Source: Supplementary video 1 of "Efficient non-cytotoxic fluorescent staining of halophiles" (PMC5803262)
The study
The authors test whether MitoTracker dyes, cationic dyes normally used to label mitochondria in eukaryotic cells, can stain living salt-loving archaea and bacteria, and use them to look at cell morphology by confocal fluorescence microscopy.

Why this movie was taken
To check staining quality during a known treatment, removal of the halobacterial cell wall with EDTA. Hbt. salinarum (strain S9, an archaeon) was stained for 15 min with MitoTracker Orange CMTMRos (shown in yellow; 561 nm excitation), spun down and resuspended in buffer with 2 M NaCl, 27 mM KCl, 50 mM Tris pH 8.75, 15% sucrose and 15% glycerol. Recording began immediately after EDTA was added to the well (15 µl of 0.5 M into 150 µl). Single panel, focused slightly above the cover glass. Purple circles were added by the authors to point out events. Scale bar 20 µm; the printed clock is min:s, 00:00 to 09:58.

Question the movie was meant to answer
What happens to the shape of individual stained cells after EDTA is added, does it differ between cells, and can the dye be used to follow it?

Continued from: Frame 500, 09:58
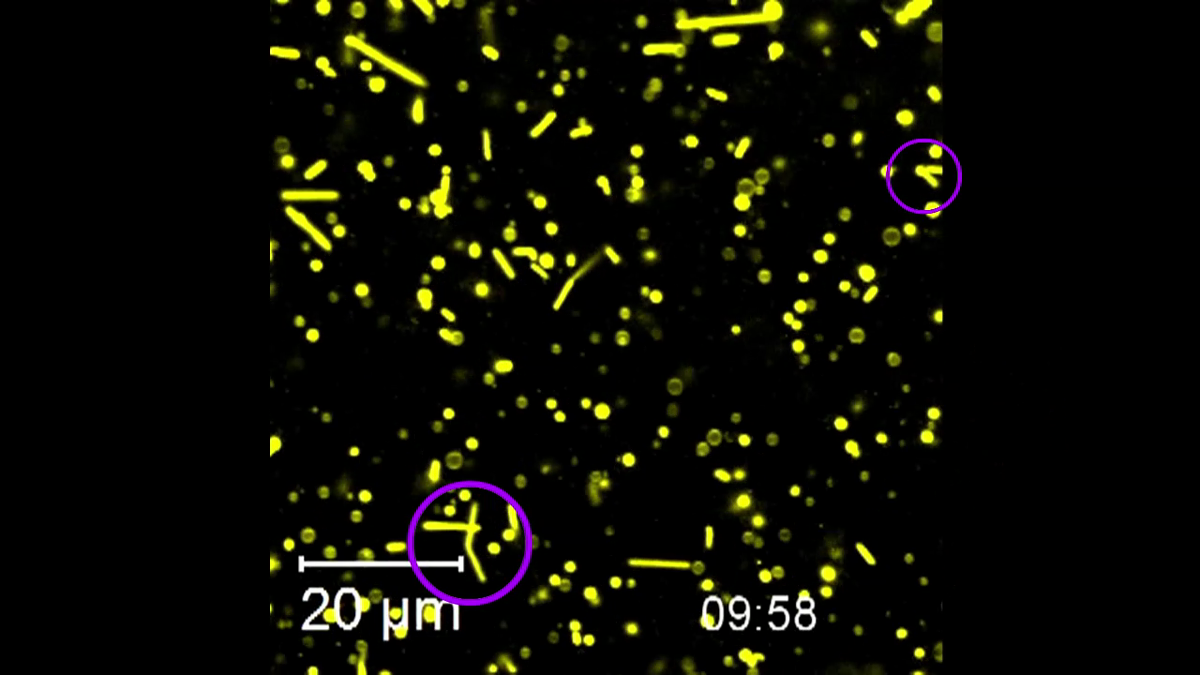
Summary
Halobacterium salinarum is held as a rod by its S-layer, a glycoprotein lattice that, from other work, needs high salt and divalent cations (PMC5329092). EDTA should remove those cations, leaving the membrane free to round up. At 00:00 most bright cells are straight rods, with dim round bodies already among them. Short rods change first, swelling at one pole: one bulges at about 00:54 and is nearly round by 01:40, and others form balls on shafts from about 02:05 and 02:49. Long rods resist longer, then bend before rounding. From 02:50 they kink, fold into a hook or V, and draw both arms into a ball that grows at the bend or end. The longest rod yields after 04:12 and carries its ball at a mid-cell kink by 05:00; the 9.5 µm rod circled from 06:30 follows the same route at 07:34–08:12. Across the field, bright round cells stay below about 20 until 03:20, rise steeply between about 04:30 and 06:50, and level off near 70, while rods of 4 µm or more fall from about 40 to 12. Some rods near 10 µm are still straight at 09:58 and one is only bent. Walls therefore probably fail cell by cell, each after its own delay.

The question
The movie clearly shows that stained rods become round and that timing, route and pace differ. Short rods bulge from one end; long rods bend first, near a pole, at mid-cell or at two sites. Followed cells take about 45–75 s from first bulge or bend to a sphere in the fast cases (00:54–01:40, 02:49–03:58, 03:42–04:58, 06:04–07:18), but others linger for minutes: a short rod that swells from 02:05 is round only at about 06:40, and the longest cell is still a dumbbell after 06:40. The dye stays in folding and rounded cells, so it can follow shape, but contact, tilt and drift hide some end states. The cause is only partly answered. There is no buffer-only control; in the paper's movie of stained cells in growth medium, rods stay rod-shaped for over six minutes, and in its agar movie, where EDTA-treated cells are held in place, rods likewise turn to spheres unsynchronized, so tilt cannot explain the change. The S-layer is not labelled, and retained dye does not prove viability.

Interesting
First, collapse of long rods starts at discrete hinges while neighbouring segments stay straight, and in one cell the bend at 03:42 forms at a narrow waist visible from 03:24. Hinges may be lattice defects, division sites or zones of new wall; in Haloferax, S-layer glycoprotein is inserted at mid-cell (PMC7157517). I am fairly confident of local bending, but not of its cause. Label the S-layer and FtsZ, and use cryo-electron tomography at early times.

Second, a sphere needs less surface than a rod of equal volume. Rounded cells must therefore fold or shed membrane, or take up water. The authors report small mobile microspheres during conversion in agar, which fits shedding; here the number of small specks does not rise measurably, perhaps because they drift away or are too faint. Super-resolution membrane imaging with volume measurement, at varied sucrose, would decide.

Third, round bodies come in two kinds. Bright ones multiply about fourfold as rods disappear; dim ones, some rimmed, are present from 00:00, stay near 25–35 and are not apparent in growth medium. So the dim ones are probably not the usual product of EDTA collapse but cells damaged earlier, leaky or depolarized, that took up little dye; I hold this tentatively. Test it with a reversible potential dye, a permeability stain and an EDTA-free control.

